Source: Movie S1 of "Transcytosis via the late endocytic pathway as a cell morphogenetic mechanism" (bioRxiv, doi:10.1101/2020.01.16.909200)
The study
The authors film tracheal terminal cells in living Drosophila embryos. Each cell extends a branch containing a subcellular tube. The tube membrane is the apical domain; the outer membrane, including filopodia, is the basal domain. They ask how membrane is shared between the two domains as the cell grows.

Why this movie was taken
It is part of the basic description of membrane organisation, comparing membrane-bound fluorescent reporters expressed in the tracheal cells with btl-gal4. No treatment is mentioned for this movie. Reporters in this part of the study include CD4::mIFP, a general membrane marker, and the PH domain of PLCδ fused to GFP or mCherry, which binds PIP2 and is used as a plasma membrane marker. The movie opens in red and white and ends in inverted greyscale, where darker means more signal. Which reporter has which colour is not stated, nor whether the file joins several sequences. The printed clock reads 0 min in the first frame and 76.5 min in the last. Scale bar 5 µm.

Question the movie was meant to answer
Where in the cell is each membrane reporter found during growth, and do their distributions match or differ?

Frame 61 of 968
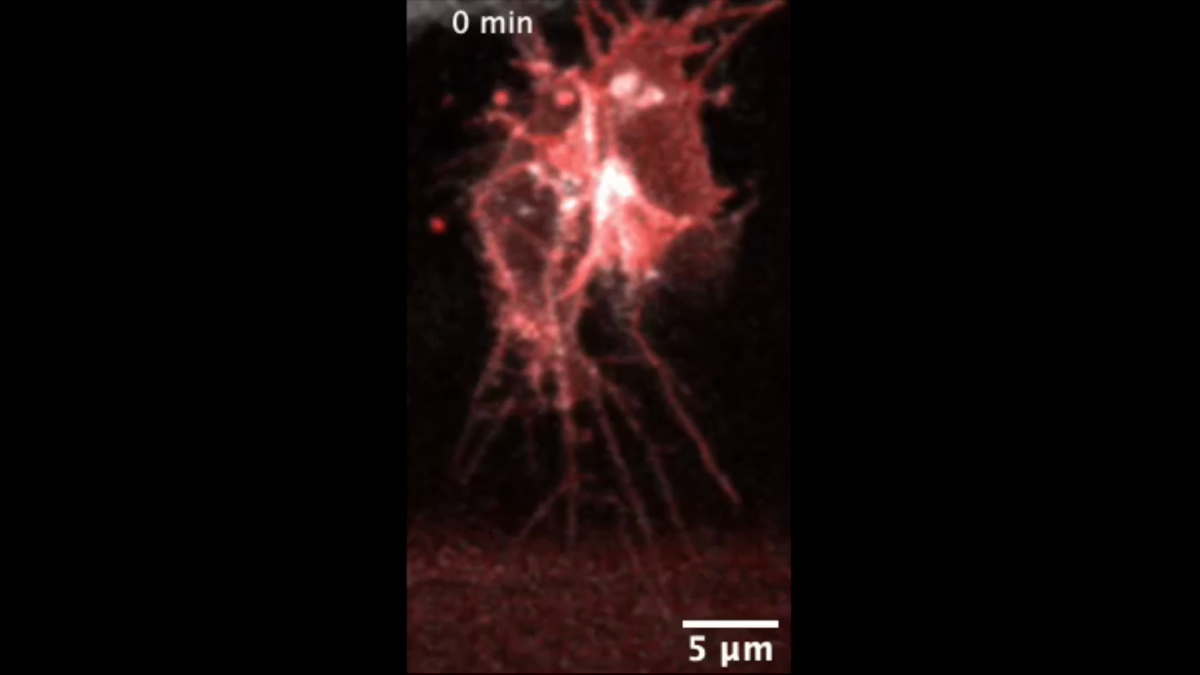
Tracheal terminal cells build an air-carrying branch by elongating and forming a membrane-lined tube inside their own cytoplasm. The tube membrane is apical and faces the lumen; the outer, basal membrane carries filopodia. From other work, FGF (Branchless) signalling through Breathless guides this outgrowth, actin supports the filopodia, and membrane trafficking supplies both surfaces. The opening title names the reporters: CD4::mIFP, a transmembrane protein carried by the secretory route, and PH::GFP, which binds PIP2 from the cytosol. The experiment asks whether they report the same membranes as both domains expand.

At 0 min the system is early in outgrowth: a cluster of tracheal cells sits at the branch tip, and the leading cell, probably the terminal cell, is still short and broad. It projects a fan of thin filopodia, some nearly 10 µm long, in the likely direction of growth. Both reporters outline the cell bodies and filopodia, so both reach the basal membrane. They are strongest together where the cells meet, probably at the apical membrane around the existing lumen, although stacked membranes and saturation prevent comparison there. CD4::mIFP also dominates in small spots inside the cells, probably trafficking compartments, whereas PH::GFP adds a diffuse cytoplasmic haze, as expected of a protein that binds membrane from the cytosol. The large dim area in the leading cell is probably its nucleus. No tube can yet be traced toward the filopodia.

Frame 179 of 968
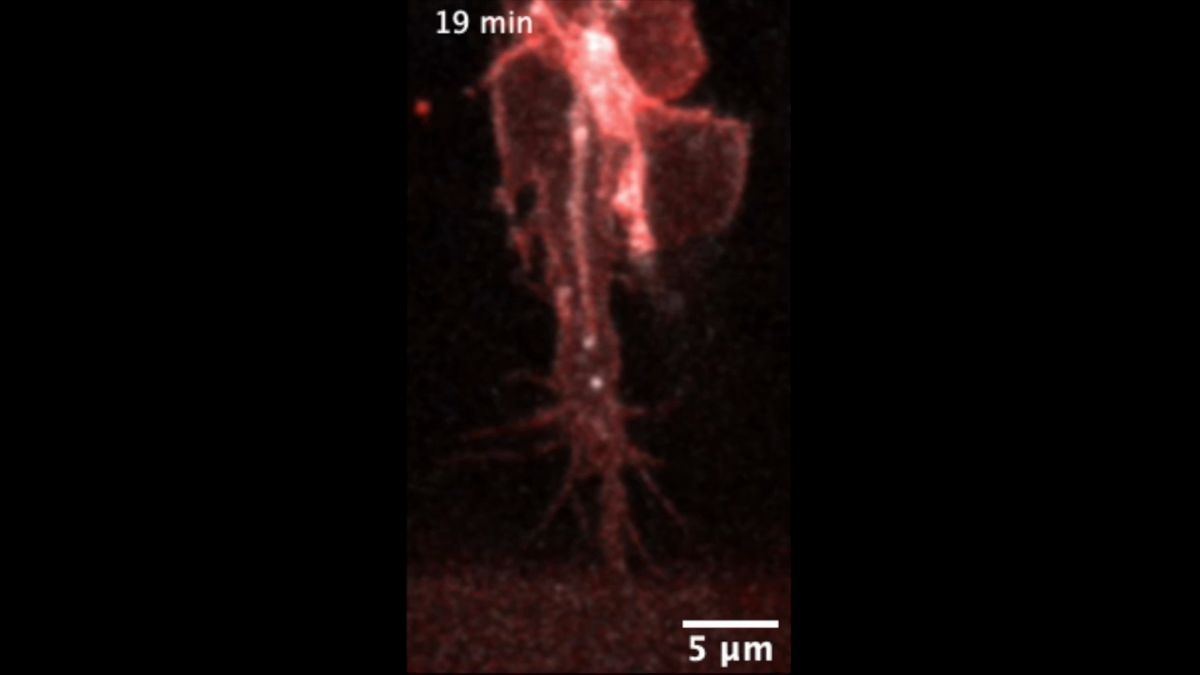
The terminal cell has turned its broad front into a branch and is now extending its subcellular tube. By 6 min one thick process leads among the filopodia, and the cell body then narrows behind it. Paired membrane lines, hinted at then, are clear by 10 min and run about 13 µm down the cell's axis at 19 min, so apical membrane is growing inward along with the basal surface. Filopodia now radiate mostly from the growth tip and its flanks.

Both reporters still outline the basal membrane and the tube, but CD4::mIFP leans further toward the tube: at 15–18 min its tube signal is about 1.7–2 times its basal signal, against 1.2–1.5 for PH::GFP. The reporters clearly part company in compact spots near and ahead of the tube's end, which the authors mark at 10 and 18 min. From 14 min CD4::mIFP is 3–4 times stronger in them than in the surrounding cytoplasm, while PH::GFP is no stronger than around them. They are therefore probably internal compartments poor in PIP2, such as endosomes, and not plasma membrane; their positions would suit supply to the tube, though no fusion is seen. Two lie about 4 µm apart at 18 min and 2 µm apart at 19 min. The bright streak in the adjoining cell group lengthens separately, probably apical membrane along the stalk lumen.

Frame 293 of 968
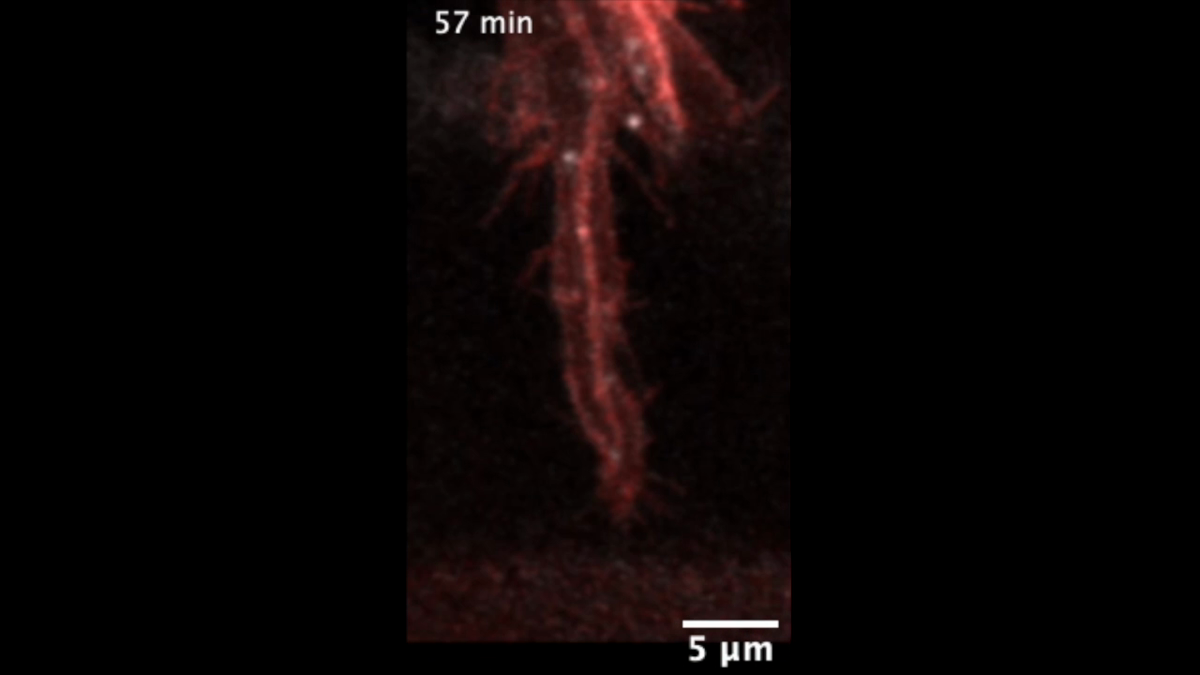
The terminal cell is now carrying its apical tube almost to the tip of a slimmer, more even branch. The paired tube membranes can be followed for at least 20 µm, and the gap between tube end and main growth tip narrows from roughly 7 µm to 3–4 µm, mostly after 38 min. Apical growth is therefore catching up with basal outgrowth, which probably requires membrane delivery to the tube as well as the surface. The tip's filopodial fan becomes smaller and fluctuates, with longer filopodia still present at 53–55 min and only short ones at 57 min, while filopodia and small tufts along the shaft come and go.

Both reporters still mark tube and basal membrane. CD4::mIFP keeps its stronger tube bias until about 32 min, up to 2.5 times its basal signal against about 1.6 for PH::GFP; after 36 min both reporters sit near 1.5–2. Even bleaching of one reporter would not change its own tube-to-basal ratio, so their distributions may truly converge, although focus could contribute. CD4::mIFP spots remain ahead of the tube at 22 min, and one sits at the tube's end at 29 min with no matching PH::GFP peak. Later spots lie mostly along the branch, consistent with trafficking compartments, but their paths cannot be followed.

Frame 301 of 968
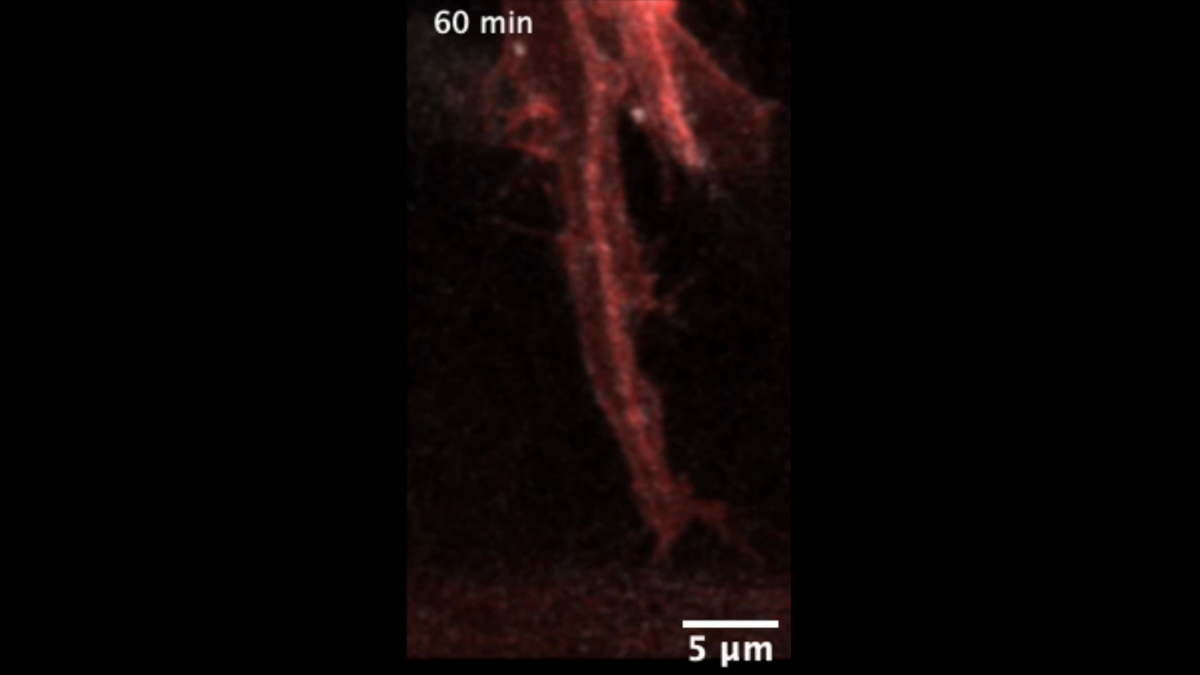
The terminal cell is actively probing at its growth tip. Several filopodia radiate from the tip by 58 min, and by 60 min it ends in a fork, with a short forward prong and a longer one angled toward the adjoining cell group. The distal branch swings toward that side as the bend in its tube straightens, perhaps because adhering filopodia pull on it, though tissue movement could contribute. Forward gain is small, about 1–2 µm.

Mid-shaft, a basal bulge with filopodia enlarges by 58 min and persists at 60 min, on a flank that carried similar tufts earlier. It could seed a side branch, but no tube enters it. The long filopodia at the branch base have largely withdrawn.

CD4::mIFP and PH::GFP both still mark tube and basal membrane, in similar proportion. At 58 min the tube ends at a CD4::mIFP spot about 2–3 µm short of the growth tip, a spot that PH::GFP does not share. By 60 min the tube's end is too faint to place, so its lag behind the tip cannot be judged.

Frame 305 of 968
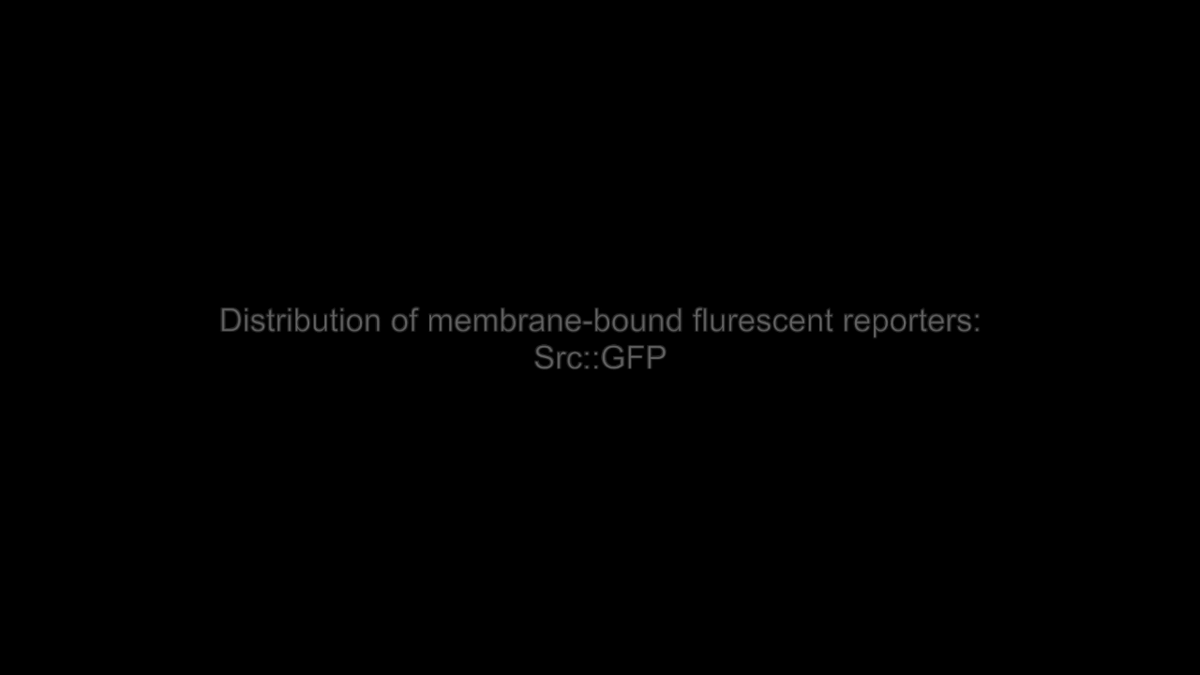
No cell is visible here. A title announces a new sequence with Src::GFP, so the first terminal cell's record ends at 60 min with its tip forked and its mid-shaft bulge unresolved. The file therefore joins several sequences, and growth seen next should not be read as a continuation of that branch.

The new reporter asks the same question through another route to the membrane. From other work, Src-type GFP reporters carry a short Src sequence whose lipid anchor and basic residues hold them on the cytoplasmic face of membranes. CD4 is a transmembrane protein delivered by secretory traffic, whereas the PH domain binds PIP2 from the cytosol. If Src::GFP also marks both tube and basal membrane, the shared labelling would be unlikely to depend on one targeting mechanism. A clear bias toward either surface, or toward internal spots, would suggest that anchoring affects where a reporter accumulates.

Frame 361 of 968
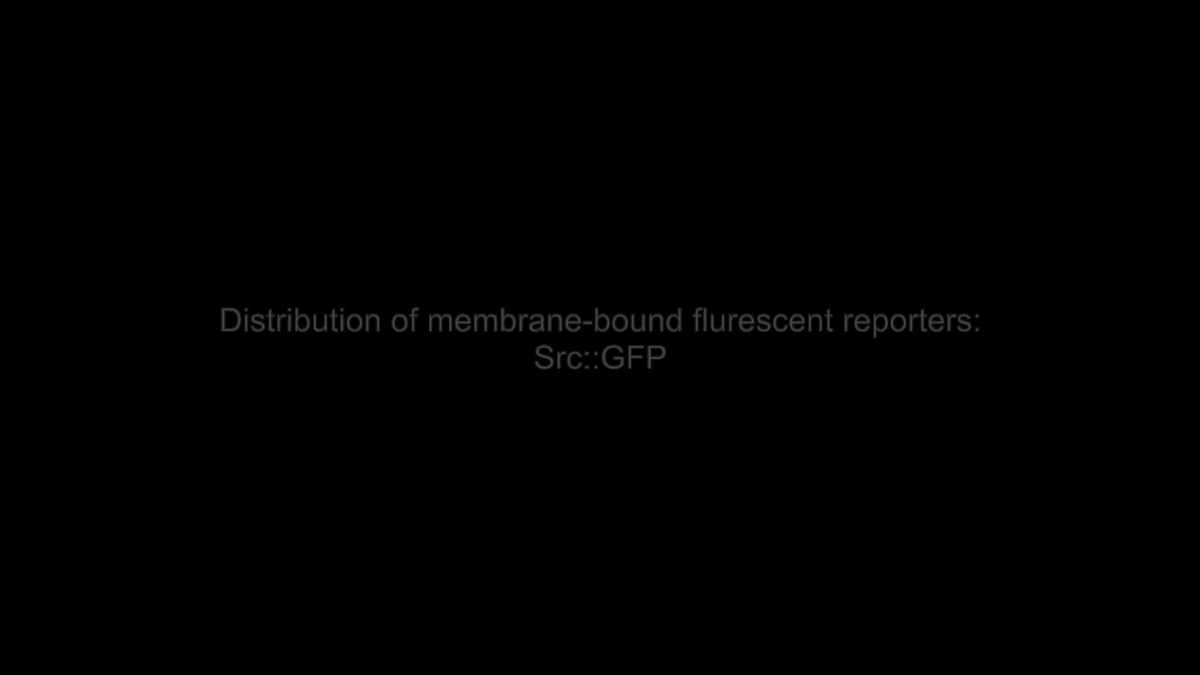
No terminal cell is in view during this interval; the Src::GFP title simply stays up and fades, so nothing new can be said about tube growth, filopodia or where the reporter sits. The first cell's outcome after 60 min remains unknown, and the comparison between membrane reporters waits on the next sequence.

When that cell appears, Src::GFP will probably be shown alone. Its balance between tube and basal membrane would then have to be judged within one cell, where the closely paired tube membranes can look brighter than a single outer membrane without holding more reporter per unit area.

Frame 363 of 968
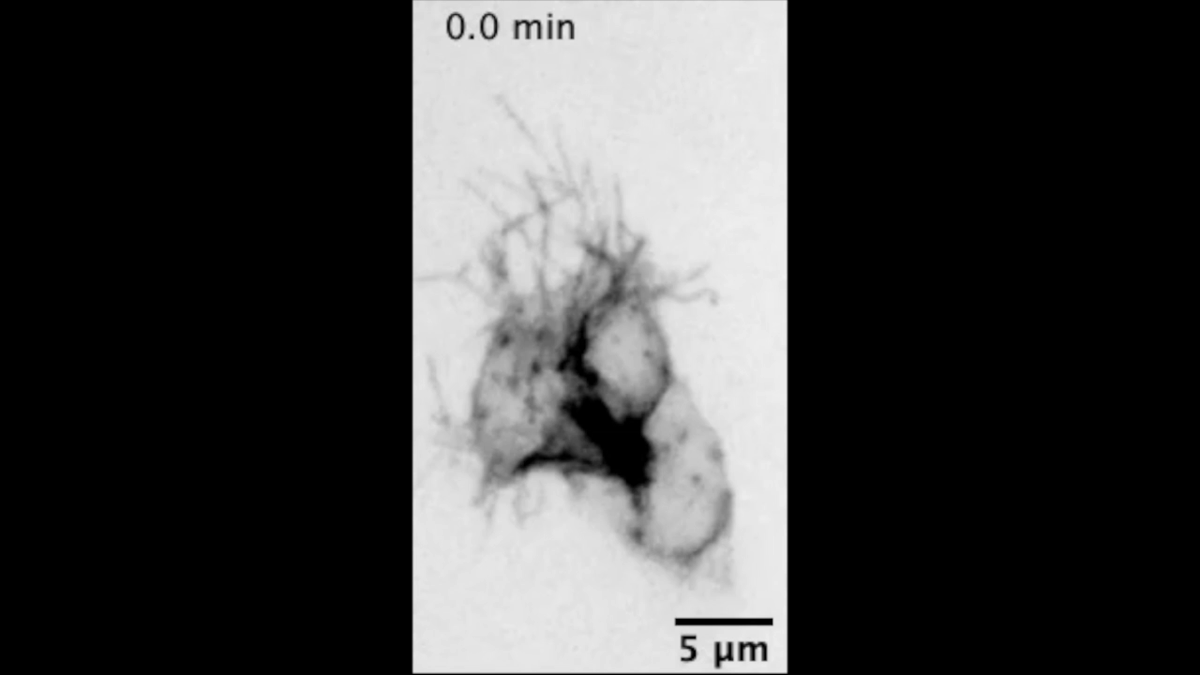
A second group of tracheal cells is at a similar early stage to the first: at 0 min it probes its surroundings with filopodia before any elongated branch has formed. Two rounded cells or lobes share the front, and thin filopodia, the farthest reaching about 10 µm, fan mostly from that side, with shorter ones at the flanks. Which of them is the terminal cell is not yet clear.

Src::GFP outlines the cell bodies and fills even thin filopodia, so a lipid-anchored reporter also reaches the basal membrane. It is by far strongest where the cells meet, in a mass with a narrower arm running toward the filopodial base. This is probably apical membrane around the existing lumen, perhaps with a tube starting to enter the leading cell, but stacked cell contacts could contribute and the signal looks saturated, so enrichment cannot be measured. Small internal spots, clearest in one leading cell, may be endosomes or other trafficking compartments. The large pale areas are probably nuclei.

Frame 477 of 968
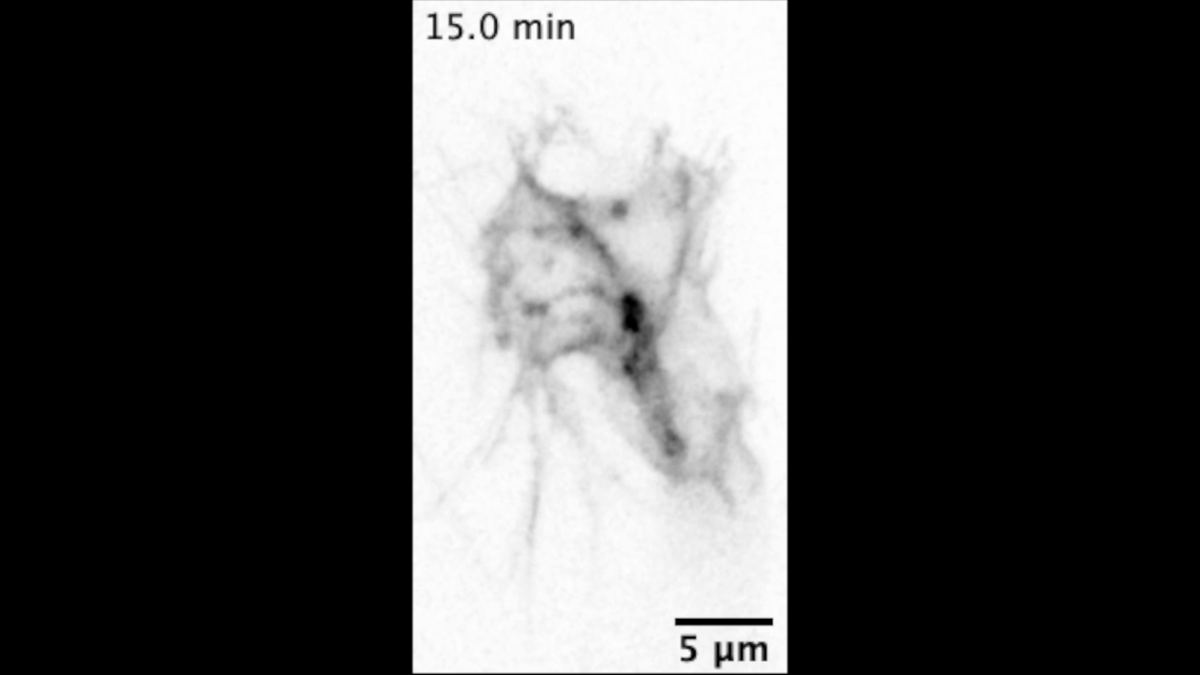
The two leading cells are taking on different roles, and one is probably turning into the terminal cell. The front filopodial fan shortens after 0 min and a notch opens between the two cells by 12.5 min. Meanwhile the cell on the notch's far side from the rear cell sends long filopodia backward from its flank, one about 11 µm by 15 min. In dorsal branches the terminal cell is known to send its branch ventrally while the fusion cell extends filopodia dorsally (PMC5117212), so its neighbour may be the fusion cell and the rear cell a stalk cell.

The arm I took for a possible tube at 0 min now resolves into the contact between the leading cells. Src::GFP remains strongest at a compact spot where the cells meet, probably apical membrane, and from about 9 min a weaker, uneven band runs rearward along the stalk cell, reaching about 8 µm as the group stretches, perhaps along a stalk lumen. A thin line crossing the probable terminal cell from about 10 min may be the first tube, or a membrane fold. Signal and background both fade smoothly, which fits bleaching, so reporter loss cannot be inferred.

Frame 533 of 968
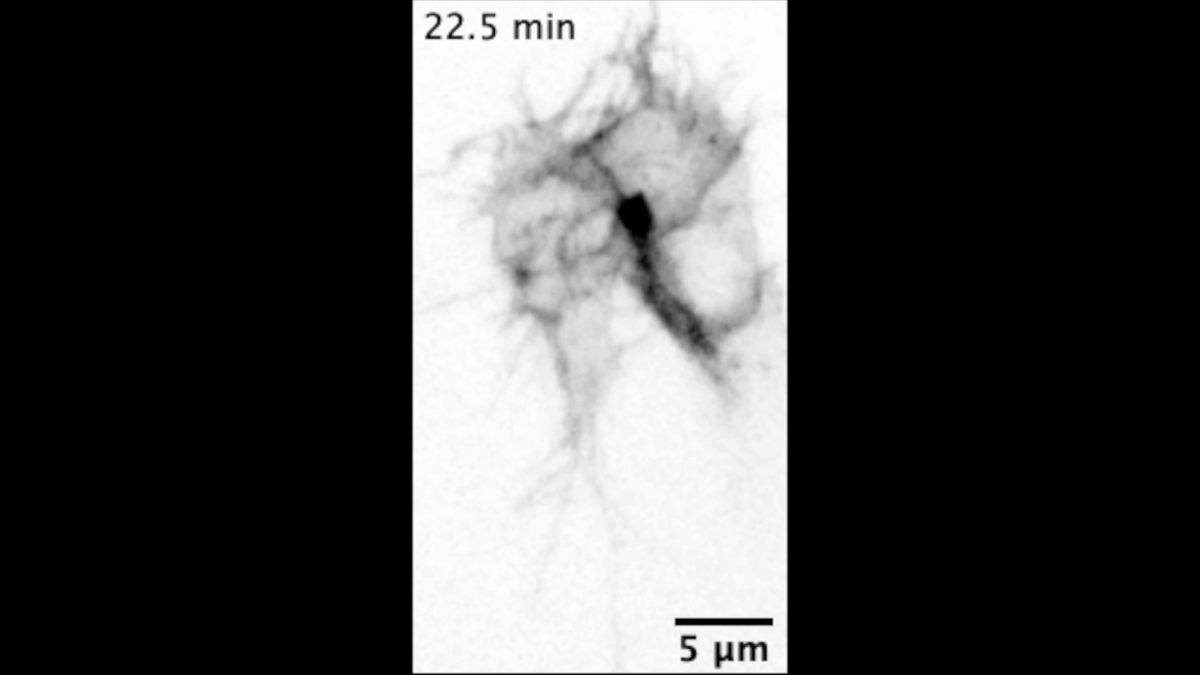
The probable terminal cell is now committing to outgrowth: it converts the rear-facing flank that bore only filopodia into a true branch. A broad process appears there by 18.5 min and by 22.5 min extends about 7 µm beyond the cell body, with fine filopodia continuing from its tip. It forms quickly, then mainly holds its length, while the cell group moves about 5 µm forward, by migration or tissue movement. The neighbouring, probable fusion cell renews its forward filopodia.

Src::GFP marks this new basal surface faintly but remains strongest at the junction between cells, where the spot becomes larger and more compact, perhaps as apical membrane gathers. Curved, sometimes paired lines run from it into the terminal cell from 16 min; they may be the first tube, but their looping course also fits folds or internal membranes, and none clearly enters the new branch. The overall signal steps up at 15.5 min together with the empty background, so it reports a change in imaging settings and not new reporter. A large round compartment in the neighbour, probably endosomal, comes and goes from view.

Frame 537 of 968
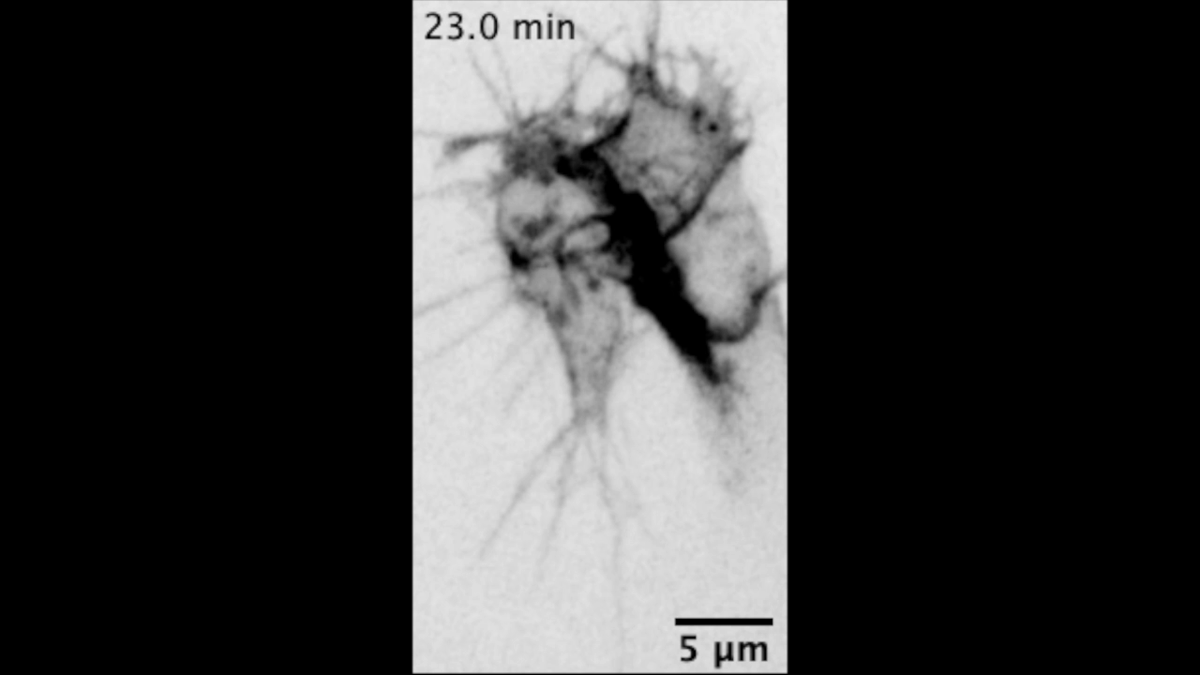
The cell group has barely changed in this half minute. The abrupt rise in signal also lifts the empty background, so it points to a change in imaging settings, not to new Src::GFP or membrane delivery. Brightness before and after this point cannot be compared, and my earlier reading of a stronger junctional signal as gathering apical membrane is less secure.

The basal surface is now easier to read. The terminal cell's new branch keeps its roughly 6–7 µm length, and several filopodia splay from its tip, one about 9 µm long. Others line the cell's outer flank, so it is still probing widely.

Src::GFP remains strongest from the cell junction along the rearward stalk, probably on apical membrane, though this band is now saturated. Beside it, a pale-centred loop about 2.5 µm long persists in the terminal cell. It may be an early tube or an internal compartment, and no continuous tube can be followed into the branch.

